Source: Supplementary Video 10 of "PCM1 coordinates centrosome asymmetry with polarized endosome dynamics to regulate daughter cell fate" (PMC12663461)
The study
The authors image radial glia progenitors (RGPs), the neural stem cells of the embryonic zebrafish forebrain, in living embryos. They ask how the centrosome-associated protein Pcm1 relates to division and daughter cell fate, comparing control embryos with embryos lacking Pcm1.

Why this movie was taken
It is one of three example recordings (Videos 8-10) from a clonal analysis in which single labelled RGPs are followed over many hours. The embryo is Tg[HuC-GFP], in which neurons are green. H2B-mRFP mRNA, injected into one blastomere at the 16-32-cell stage, marks nuclei of sparse cells red. The supplement also lists Par-3-GFP, green on the apical side. Whether this embryo received control or pcm1 morpholino is not stated. Single panel; an arrow marks basal as up; white outlines and letters are the authors' annotations. Maximum projection of 10-15 planes, 1 µm apart; stacks every 6 min, from 20 to 36 hours post fertilization; the file may not show every stack. Clock in minutes. Scale bar 10 µm. The file opens with a text card.

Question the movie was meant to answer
What does the labelled RGP do over time, and what is the HuC-GFP status of the followed cell and any progeny?

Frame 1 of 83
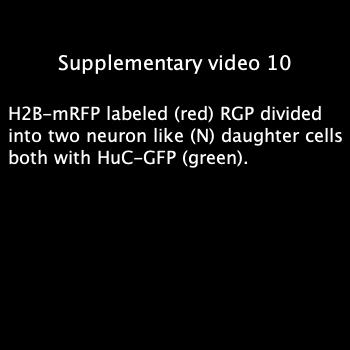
Radial glia progenitors (RGPs) build the embryonic zebrafish forebrain. Each spans the neuroepithelium from an apical surface at the ventricle, where Par-3 gathers, to the basal side, where neurons collect. In other work, RGP nuclei travel along this axis with the cell cycle and divide at the apical surface. A division can yield two progenitors, one progenitor and one neuron, or two neurons, and the balance sets how long the stem cell pool lasts against how fast neurons are made. Pcm1 scaffolds the satellites around centrosomes, so it could plausibly influence how the two daughters inherit fate-biasing components.

H2B-mRFP sits on chromatin, so it should reveal the followed nucleus's position, its condensation at mitosis and its daughters. HuC-GFP turns on as cells commit to being neurons; because GFP must be made and mature, its appearance will lag behind the fate decision.

No cell is visible yet: this frame is a text card. It states the authors' reading, that one RGP divides into two neuron-like daughters, both HuC-GFP-positive. Such a division would use up the progenitor. The coming frames must show that, and without knowing the morpholino, this clone alone cannot assign the outcome to Pcm1.

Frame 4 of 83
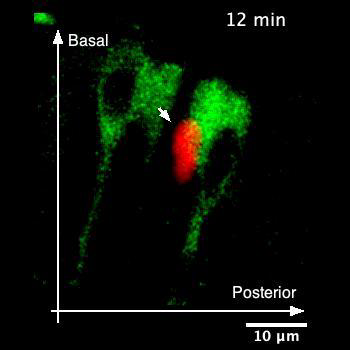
The followed RGP is in interphase: its H2B-mRFP fills a smooth, unbroken oval nucleus, about 10 by 5 µm, with no condensed chromosomes. The nucleus is stretched along the apicobasal axis, as expected in a slender cell squeezed between neighbours, and it lies well away from the apical side, just below the neuronal cell bodies. In other work, RGP nuclei in this position are usually in G1 to G2 and must move apically before mitosis, but H2B alone cannot tell those phases apart.

The neighbours have already switched on HuC. Their cell bodies sit basally and trail thin processes toward the ventricle, probably apical attachments that newborn neurons have not yet withdrawn. HuC-GFP overlaps the RGP nucleus only along its side facing the bright posterior neuron, so in this projection the overlap probably belongs to that neuron. The RGP itself shows no clear HuC signal, which gives a baseline for judging its daughters.

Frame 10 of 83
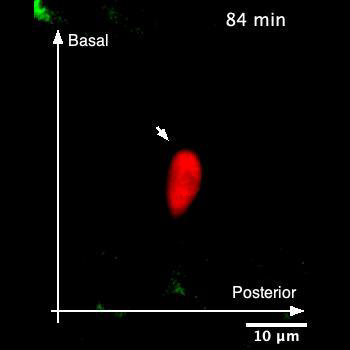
The RGP is moving its nucleus toward the ventricle, as expected for interkinetic nuclear migration before division. The nucleus barely shifted for the first hour, then moved about 4-5 µm apically between 60 and 84 min, mostly in the last 12. It still lies some 11 µm from the apical patch below it. Its H2B-mRFP remains smooth, so it has not entered mitosis. In other systems, microtubule motors or actomyosin drive such migration in G2, but this movie cannot identify the force or the phase.

The neurons did not lose HuC: stable GFP cannot clear from several cells within 12 min, so the projected planes or crop probably changed, which could also contribute to the apparent nuclear jump. Without that overlap, the RGP nucleus shows no HuC-GFP, supporting the earlier reading that the signal was a neighbour's. The small GFP patch apical to the nucleus may be Par-3 at an endfoot, though whose endfoot is unclear.

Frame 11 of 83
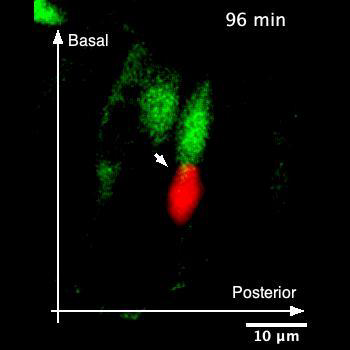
The RGP is still carrying its nucleus toward the ventricle. The nucleus has moved about 2 µm further in 12 min, while the apical GFP patch below it has stayed almost in place. That makes a shift of the whole tissue an unlikely explanation and suggests the earlier apical move was at least partly real. The nucleus has also become slightly shorter, with its basal end advancing more than its apical end. This could reflect pushing from behind or reshaping between neighbours, though a changed focal range could contribute. Its H2B-mRFP shows no condensed chromosomes, and about 10 µm remain to the patch, so mitosis has not begun.

The neighbouring neurons are visible again, confirming that they never lost HuC. The posterior neuron sits directly basal to the RGP nucleus, and its GFP overlaps only the nuclear tip. The rest of the nucleus lacks GFP, so the overlap is probably projection of that neuron rather than HuC expression by the RGP.

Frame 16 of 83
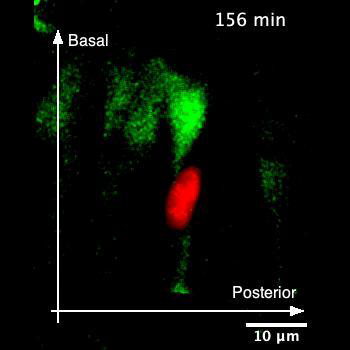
The RGP has stalled its nucleus. Over this hour the nucleus stays about 10 µm from the apical foot, and its H2B-mRFP remains smooth and oval, so the cell is still in interphase. In other work, RGP nuclei usually make their final G2 run to the ventricle quickly and without a stop. The earlier shift was therefore probably a slower or passive displacement by crowding, and my link to imminent division was premature.

The posterior neuron is moving away basally: its brightest region shifts about 4 µm, and its cell body narrows into a thin apical tail. As it withdraws, the GFP overlap at the RGP's nuclear tip disappears, supporting the view that this signal was the neuron's and the RGP is HuC-negative.

A GFP strand now reaches the apical patch. It is probably this neuron's HuC-GFP-filled process passing the RGP nucleus and still anchored at the ventricle. The patch is therefore more likely its endfoot than Par-3 alone, although the RGP's own process is not excluded.

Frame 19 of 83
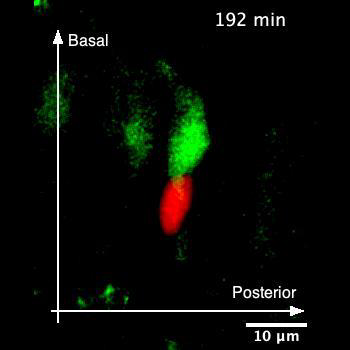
The RGP holds its nucleus in place and stays in interphase: its H2B-mRFP is smooth, and the nucleus rocks only 1-3 µm basally and back, with no sustained run toward the ventricle.

The HuC-positive strand below it loses its endfoot-like tip by 168 min, and its visible end then stays at least 4 µm basal of where the foot was. The posterior neuron may be letting go of the ventricle; in chick spinal cord, newborn neurons detach by shedding their apical tip (PMC5653239). But the same foot had faded at 132 min and was back by 144 min, so a process slipping out of the imaged planes would look the same. The strand is also faint enough for video compression to clip its end, so the small later shifts of that end say nothing about retraction. Par-3-like spots near the ventricle come and go, so they cannot settle this.

The neuron's brightest region has shifted about 5 µm back apically, so the basal departure I described was not sustained. GFP again crosses the RGP's nuclear tip as a narrow streak in line with the strand, consistent with the neuron's process passing over an RGP that remains HuC-negative.

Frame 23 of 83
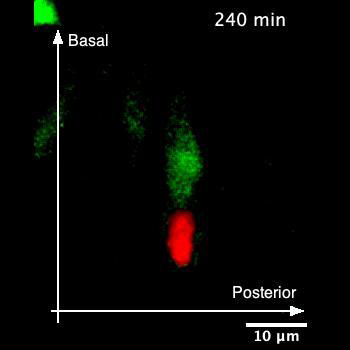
The RGP resumes its trip toward the ventricle and may now be entering mitosis. After holding still until 204 min, its nucleus travels about 6 µm apically in 24 min, roughly halving the remaining distance to where the apical foot was seen. The neighbours do not all shift with it, so this fits a directed G2 run; in zebrafish retina such runs last 5-30 min just before division and depend mainly on actomyosin (PMC2791877). The advance at 60-96 min came about two hours before this one, so it looks more like the undirected wandering that fills interphase there than a first step of this run.

At 228 min the nucleus shortens and widens. By 240 min its H2B-mRFP forms a narrower, uneven-edged bar lying along the apicobasal axis. This could be condensing chromosomes, but the saturated signal could equally be a squeezed interphase nucleus.

The GFP strand no longer hangs free below the nucleus. At 228 min GFP caps the nucleus's apical end, about 3 µm apical of the strand's end at 204 min, with faint flecks along both flanks. A neuronal process that had let go should not lengthen again, so either a neighbour's process is still there, pressed against the RGP, or some of this weak GFP lies in the RGP's own apical cytoplasm. It is too faint and brief to call HuC expression. The overlap at the basal tip does disappear as the nucleus leaves the posterior neuron behind, which supports projection there. HuC-GFP dims in several neurons together at 240 min, which suggests changed imaging depth rather than lost expression.

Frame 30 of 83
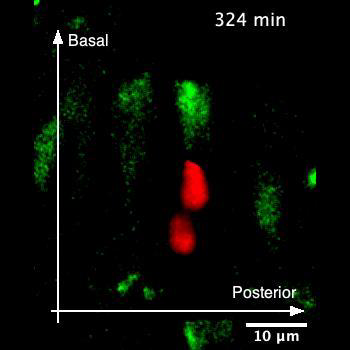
The RGP has divided. Its H2B-mRFP condenses into a lobed clump at 252 min, then at 264 min into a rough-edged rosette, probably prometaphase chromosomes or a plate seen face-on, at nearly the level of the apical GFP patches, which lie anterior to it. This confirms that the last apical run ended in mitosis near the ventricle; the 240 min bar was therefore more likely a nucleus entering mitosis.

Chromatid separation falls between stacks. Already at 276 min the chromatin is a smooth wedge with a dimmer basal and a brighter apical lobe, probably the two daughter sets. The lobes stay about 3-4 µm apart until 300 min. The basal daughter then moves about 6 µm basally within 12 min, so at 312 min two nuclei are clearly separate, centres 8 µm apart. In zebrafish retina, such brief basal runs often follow apical division (PMC2791877), though imaging depth may have changed here too. Over the next 12 min both daughters shift only 1-2 µm further.

The HuC-positive cell body just basal to the pair fades at 288-300 min, and from 312 min the nearest one lies some 10 µm more basal. Either that neuron withdrew or a different cell is now in view, so the posterior neuron's identity is no longer certain. Neither daughter shows HuC-GFP, which leaves fate open because the reporter lags. In asymmetric divisions in zebrafish and chick, the daughter keeping the apical attachment tends to become the neuron (PMC7345741), so the basal daughter's later HuC status is informative.

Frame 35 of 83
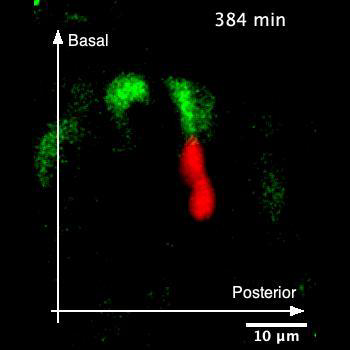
Both daughters are now well away from the ventricle, but neither has shown its fate. The apical end of the pair advances about 5 µm basally between 324 and 336 min and then holds. By 336 min the two nuclei largely overlap as one rounded H2B-mRFP profile, although one could briefly have left the imaged planes. From 348 min the basal tip advances, and by 384 min two smooth interphase nuclei are again distinguishable, centres about 6-7 µm apart. Newborn neurons and early-G1 progenitors both leave the apical zone this way, so movement alone does not separate them.

The daughters may have swapped places while overlapping: the more basal nucleus was slightly posterior before and is slightly anterior now. My plan to read fate from the basal daughter therefore depends on an uncertain identity.

HuC-GFP touches only the leading nucleus's basal tip, continuous with the posterior neuron's tapering end. This is probably projection of that neuron, not HuC onset.

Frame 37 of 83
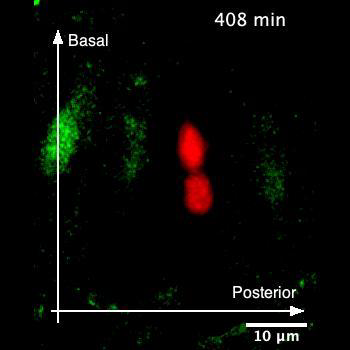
The two daughters are still travelling basally and remain HuC-negative about two hours after mitosis. The leading daughter's nuclear tip advances some 2 µm in two steps and ends up tapered, as if squeezing between neighbours. The trailing daughter moves about 2 µm by 396 min, then gives back about 1 µm. Their nuclei are now clearly separate, with centres 7-8 µm apart, confirming two interphase cells with smooth H2B-mRFP.

At 396 min HuC-GFP overlaps more of the leading nucleus's tip, but by 408 min both that signal and the posterior neuron's are gone. An anterior neuron largely disappears too, while the far-anterior neuron stays bright, so the imaged planes or tissue tilt probably changed. The leading nucleus, still in view, has no GFP of its own, which supports the neighbour interpretation. This does not exclude a neuronal fate: the decision may have been made with detectable GFP yet to accumulate. The trailing nucleus's dimmer H2B-mRFP is probably depth-related.

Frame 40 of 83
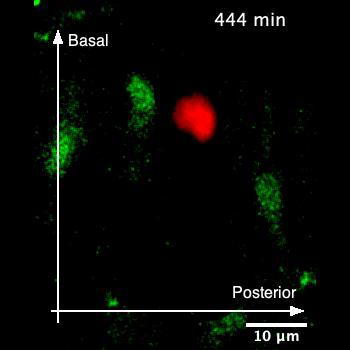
Both daughters are climbing quickly into the zone of HuC-positive cell bodies. The pair advances most between 408 and 420 min, its apical end by about 5 µm. It then holds until 432 min, when that end gains another 5 µm while the basal tip stays put. The trailing nucleus has apparently caught up, so by 444 min the two smooth nuclei probably overlap in one lobed H2B-mRFP profile. The far-anterior neuron does not climb with them, which argues against drift of the whole tissue.

H2B-mRFP brightness switches at 420 min: the leading nucleus is now dimmer. Changing depth probably explains this, but the daughters could also have traded places between stacks, so neither order nor brightness reliably tracks identity.

About three hours after mitosis, neither daughter shows HuC-GFP, even beside a bright anterior neuron. Reaching this level suits newborn neurons, but the parent RGP's nucleus also rested near neuronal cell bodies, so fate remains open.

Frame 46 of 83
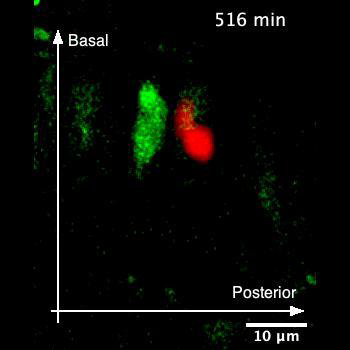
The daughters stop climbing and settle among the neuronal cell bodies, and one may now show its first HuC-GFP, about four hours after mitosis. Until 492 min, they hold their level as a single smooth H2B-mRFP profile, probably two overlapping nuclei, although one could have left the imaged planes. At 504 min two lobes appear. By 516 min the nuclei separate along the apicobasal axis, their centres about 5 µm apart, mainly because the apical one slips 2-3 µm toward the ventricle.

At 516 min speckled GFP covers the slimmer, basal nucleus and extends beyond its basal-posterior side, as newly filled cytoplasm would. The posterior neuron that caused earlier overlaps is not evident here. Still, the signal was absent 12 min earlier, and the adjacent anterior neuron brightened from 492 min, so a depth shift could have revealed the daughter's own GFP or another neuron. Only persistence, and GFP moving with this nucleus, would support HuC onset. The apical daughter remains HuC-negative.

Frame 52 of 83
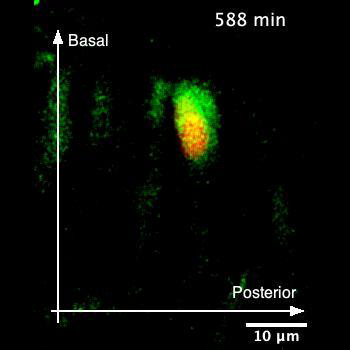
At least one daughter is now becoming a neuron: HuC-GFP persists over the basal daughter from 528 min and strengthens, about five hours after mitosis. It dips at 552 min together with the other neurons, so changing imaging depth adds flicker. Yet against the adjacent anterior neuron, the pair's peak GFP climbs from about a fifth at 516 min to parity at 540-552 min, then to one and a half times at 564 min and two and a half to three times at 576-588 min. That neuron itself fades at the end, which inflates the last step, but the rise before it is steady. This supports reading the first speckles as the daughter's own GFP accumulating, with the basal-posterior cap probably its cytoplasm.

The apical daughter is less certain. GFP covers both nuclei at 540 min, is gone from the apical one at 552 min, overlaps only part of it at 564 min, and by 588 min covers most of the combined nuclear profile and surrounds its apical end. Stable GFP cannot switch this fast, so this is probably projection of its sister's or a neighbour's cytoplasm, though a later HuC onset remains possible.

A faint GFP strand extends apically at 540 min, possibly a daughter's retained process. The pair otherwise stays at its level, as settling neurons would.

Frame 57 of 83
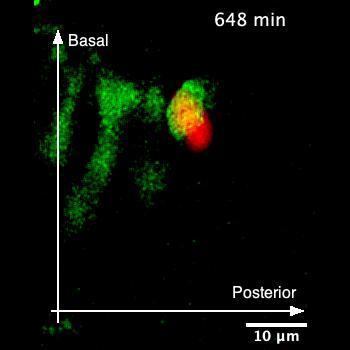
The two daughters now differ: one is HuC-positive, while its sister, about 6.4 h after mitosis, still shows no clear HuC-GFP of its own. From 600 min the nuclei can be told apart again, and GFP fills the basal-anterior one while much of the apical-posterior one is clear. The GFP that seemed to cover both at 588 min was therefore probably projected from the basal daughter.

The basal daughter's assignment is good but not secure. At 624-636 min its GFP weakens and shifts to a basal-posterior cap that covers only part of the nucleus, so a neighbour could contribute. By 648 min GFP again follows that nucleus, with a thin anterior and apical rim, as its own cytoplasm would. Other neurons vanish at 624 min and reappear at 636 min in a different arrangement, so imaging depth changed and brightness is a poor guide to expression.

The sister may be a slower neuron or a progenitor. Both stay at neuronal level, which does not distinguish these.

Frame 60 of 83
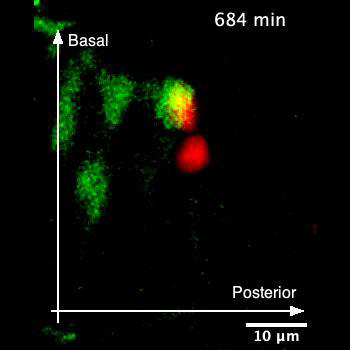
The daughters are diverging in both position and HuC status. The HuC-negative sister moves about 4 µm toward the ventricle by 672 min and then holds, while the HuC-positive daughter stays at neuronal level. Their centres are now about 8 µm apart, roughly twice the 648 min distance. The sister's H2B-mRFP stays smooth and its nucleus is rounder by 684 min, so it is in interphase. Its retreat could be the start of a progenitor's return for another division, but a late-differentiating neuron could also be displaced this way.

Separation strengthens the basal daughter's assignment: at 660-672 min GFP surrounds its nucleus on nearly all sides, as its own cytoplasm would, and stays behind when the sister leaves. At 684 min GFP is offset anteriorly and spares the nucleus's posterior edge, so overlap with a neighbour is not fully excluded. A very faint strand passes the sister apically, possibly the neuron's retained process. About 7 h after mitosis, only one daughter shows HuC; the card's two-neuron outcome is not yet evident.

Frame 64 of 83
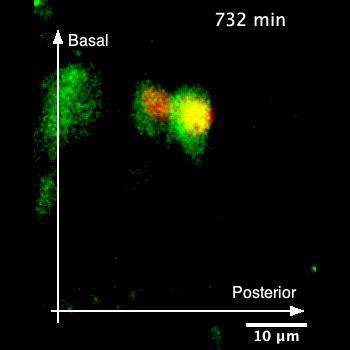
The HuC-negative sister reverses and climbs back to neuronal level, which weakens my suggestion that its retreat began a progenitor's return to divide. After reaching about 10 µm from the HuC-positive daughter at 696 min, it moves about 6 µm basally in 24 min until the nuclei nearly touch, with smooth interphase H2B-mRFP and still no clear HuC-GFP at 720 min. Its sibling meanwhile shows GFP enclosing its nucleus ever more completely, strengthening that neuronal assignment.

At 732 min the nuclei lie side by side, and for the first time each has HuC-GFP over and around it, with an apical taper below the posterior nucleus. This is the first sign of the two-neuron outcome, but the cues to identity disagree. By position and H2B-mRFP brightness, the dimmer anterior nucleus should be the HuC-positive daughter and the posterior one its sister, each having moved under 3 µm. By GFP, the posterior nucleus is now the strong one, and GFP cannot rise from nothing to that level in 12 min. The neighbours jump as well, one by nearly 8 µm anteriorly, so the tissue probably rotated or the planes shifted. Either the daughters exchanged positions, or a bright cell's GFP overlaps a different nucleus than before. Persistence around both nuclei, about 8 h after mitosis, is now the test.

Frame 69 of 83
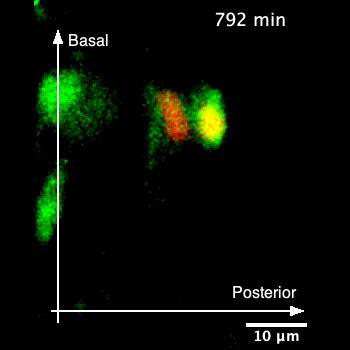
Both daughters now probably qualify as neurons, about 8.5-9 h after the RGP's mitosis: HuC-GFP stays with each nucleus for the full hour, passing much of the persistence test I set. The posterior daughter is strongly HuC-positive throughout, with GFP over its nucleus and in a basal cap that is probably its cytoplasm. Its apical taper is gone by 756 min, perhaps because the process retracted or left the imaged planes.

The anterior daughter is less secure. Weak GFP overlaps its nucleus in every stack, as late or low HuC expression would, but by 792 min much of it lies in a strip along the anterior side, trailing apically. That could be its own cytoplasm and process or a neighbour's.

Both nuclei shift about 2.5 µm posteriorly together, keeping their spacing at about 6-7 µm. The anterior one elongates, probably squeezed between neighbours, and both keep smooth interphase H2B-mRFP, with no sign of another division. Which was the earlier HuC-positive daughter remains uncertain.

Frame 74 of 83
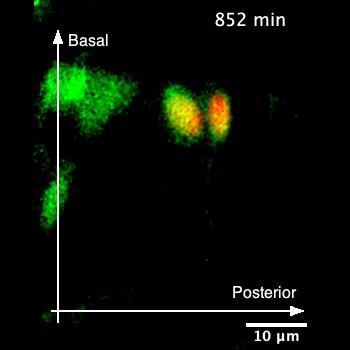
Both daughters still look like neurons, nearly 10 h after the RGP's mitosis, and GFP now fits the anterior cell's outline better. Its HuC-GFP begins as a strip along the anterior side, spreads around more of the nucleus by 828-840 min, and by 852 min covers most of it, with a basal-anterior cap and an apical rim, as its own cytoplasm would. The signal over the nucleus about doubles, mostly in the last 24 min. That could be accumulating GFP, but the nearest anterior neuron brightens about as much, so a better-centred imaging depth explains the rise equally well; the shape of the signal is the stronger evidence. The strand trailing apically from this side breaks up and is gone by 852 min, perhaps as a process retracts or leaves the imaged planes.

The posterior daughter's GFP weakens while its H2B-mRFP stays bright, and its basal cap is lost after 804 min. Stable GFP should not vanish this fast, so some of the signal I assigned to this cell, including the cap, may have been an overlapping neuron's. It remains HuC-positive, and a tapered apical extension at 840 min suggests a process of its own. Both nuclei stay in interphase at neuronal level.

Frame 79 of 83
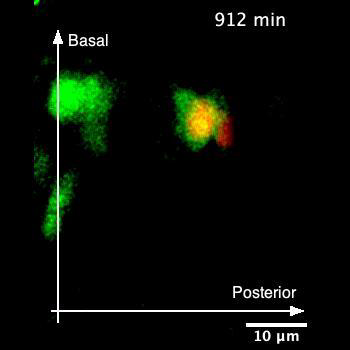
One daughter is now a convincing neuron, but its sister's status becomes less certain, almost 11 h after the RGP's mitosis. The anterior daughter shifts gradually about 3 µm posteriorly, and its HuC-GFP travels with it, enclosing the nucleus by 912 min with a basal-anterior cap, as its own cytoplasm would. Its sister hardly moves posteriorly, so the gap closes and the nuclei touch by 876 min and then partly overlap, probably through crowding among settling neurons. An apical GFP taper between them at 864-876 min broadens and is then lost; its owner is unclear.

The posterior nucleus keeps overlapping GFP until 900 min, though its H2B-mRFP dims. At 912 min a dim, GFP-poor nucleus protrudes on the apical-posterior side. If this is the sister, its earlier GFP may have included projection from the neuron or a neighbour, so I was too confident in calling both daughters neurons. Alternatively, it sits at the edge of the imaged depth, or an unrelated labelled nucleus has entered view. No mitosis is visible.

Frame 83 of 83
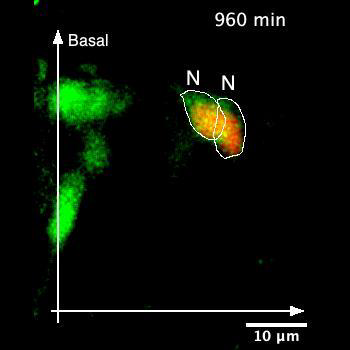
The RGP's two daughters end side by side at neuronal level, about 11.5 h after its mitosis. The evidence favours the authors' reading of two neurons (N), which would use up this progenitor, but the two cases are not equally strong.

The anterior daughter keeps HuC-GFP over its nucleus and in a basal-anterior cap throughout. The posterior nucleus, GFP-poor at 912 min, shows overlapping GFP at 924-936 min, is poor along its posterior edge at 948 min, and at 960 min has GFP across much of it plus a basal rim. Expression cannot switch this fast, so depth and overlap with its sister probably cause the flicker. The rim away from the sister suggests its own low or late HuC expression. The GFP-poor nucleus at 912 min was therefore probably this daughter, not an unrelated cell.

Both nuclei remain in interphase, with no second division seen. With the morpholino unstated, this clone cannot show whether Pcm1 shaped the outcome.

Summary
An RGP keeps its nucleus moving between the neuronal layer and the ventricle, divides apically, and sends its daughters basally, where new neurons switch on HuC. Here, the HuC-negative RGP began in interphase just below HuC-positive neurons. Its nucleus moved apically at 60-96 min, rested about 10 µm from the ventricular side until roughly 204 min, then ran about 6 µm further in 24 min. Chromatin condensed by 252-264 min and was smooth and two-lobed by 276 min, so anaphase fell between stacks. Two interphase nuclei were separate at 312 min, after the basal daughter had moved about 6 µm in 12 min. Both daughters reached neuronal level by about 444 min, still without HuC-GFP. One probably began accumulating GFP at 516-588 min, four to five hours after mitosis. Its sister moved about 6 µm apically between 648 and 696 min and returned by 720 min, still HuC-negative. From 732 min HuC-GFP overlapped both nuclei, though it fluctuated with depth and projection. At 960 min they lay side by side, both outlined as neurons (N), with no second division seen.

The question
The labelled RGP divides once near the ventricle, and both daughters settle basally among neurons. The movie answers the HuC question partly. The parent shows no clear HuC-GFP of its own (frames 10 and 19), although faint GFP caps its nucleus at frame 22, and division is clear from condensation and later paired nuclei (frames 24-29). Both daughters lack HuC at frame 40; one is probably positive and the other negative at frames 60-63. By frame 83 the anterior daughter is convincingly positive, while the posterior one is weaker and was GFP-poor at frame 79. Even so, its signal stays well above that of nuclei the authors call progenitors in the paper's other two example clones, which end with almost none. Two neurons is therefore the favoured outcome, but projection overlap and a possible exchange of positions at frames 63-64 limit certainty. With the morpholino unstated, the clone cannot test Pcm1's role.

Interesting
1. The sisters probably differ in HuC timing by about three hours (frames 46-64). One may experience stronger Notch signalling or differentiate more slowly. The negative sister was well separated from the positive one at frames 59-61, so a lag is fairly certain. Its length is not, because its GFP appears abruptly at frame 64 just as cell identities become unclear. Individual optical sections, a membrane marker and a Notch reporter, with each sister photoconverted, would test this.

2. The RGP's nucleus moved apically twice, with nearly two hours of rest between (frames 9-23). The first move came more than two hours before condensation. In zebrafish retina, directed apical runs last 5-30 min just before mitosis and earlier movement is largely undirected (PMC2791877), so crowding could explain the first move and an active G2 run the second. The rest is fairly certain, the causes speculative. A PCNA cell-cycle reporter with centrosome labelling, plus acute dynein or myosin inhibition, could separate them.

3. The HuC-negative sister moved toward the ventricle and returned without dividing (frames 57-63). It may have kept an apical attachment, or neighbours may have displaced it. The movement is fairly certain, its meaning is not. Mosaic membrane and Par-3 labelling, with laser cutting of the apical process, would show whether attachment drives it.

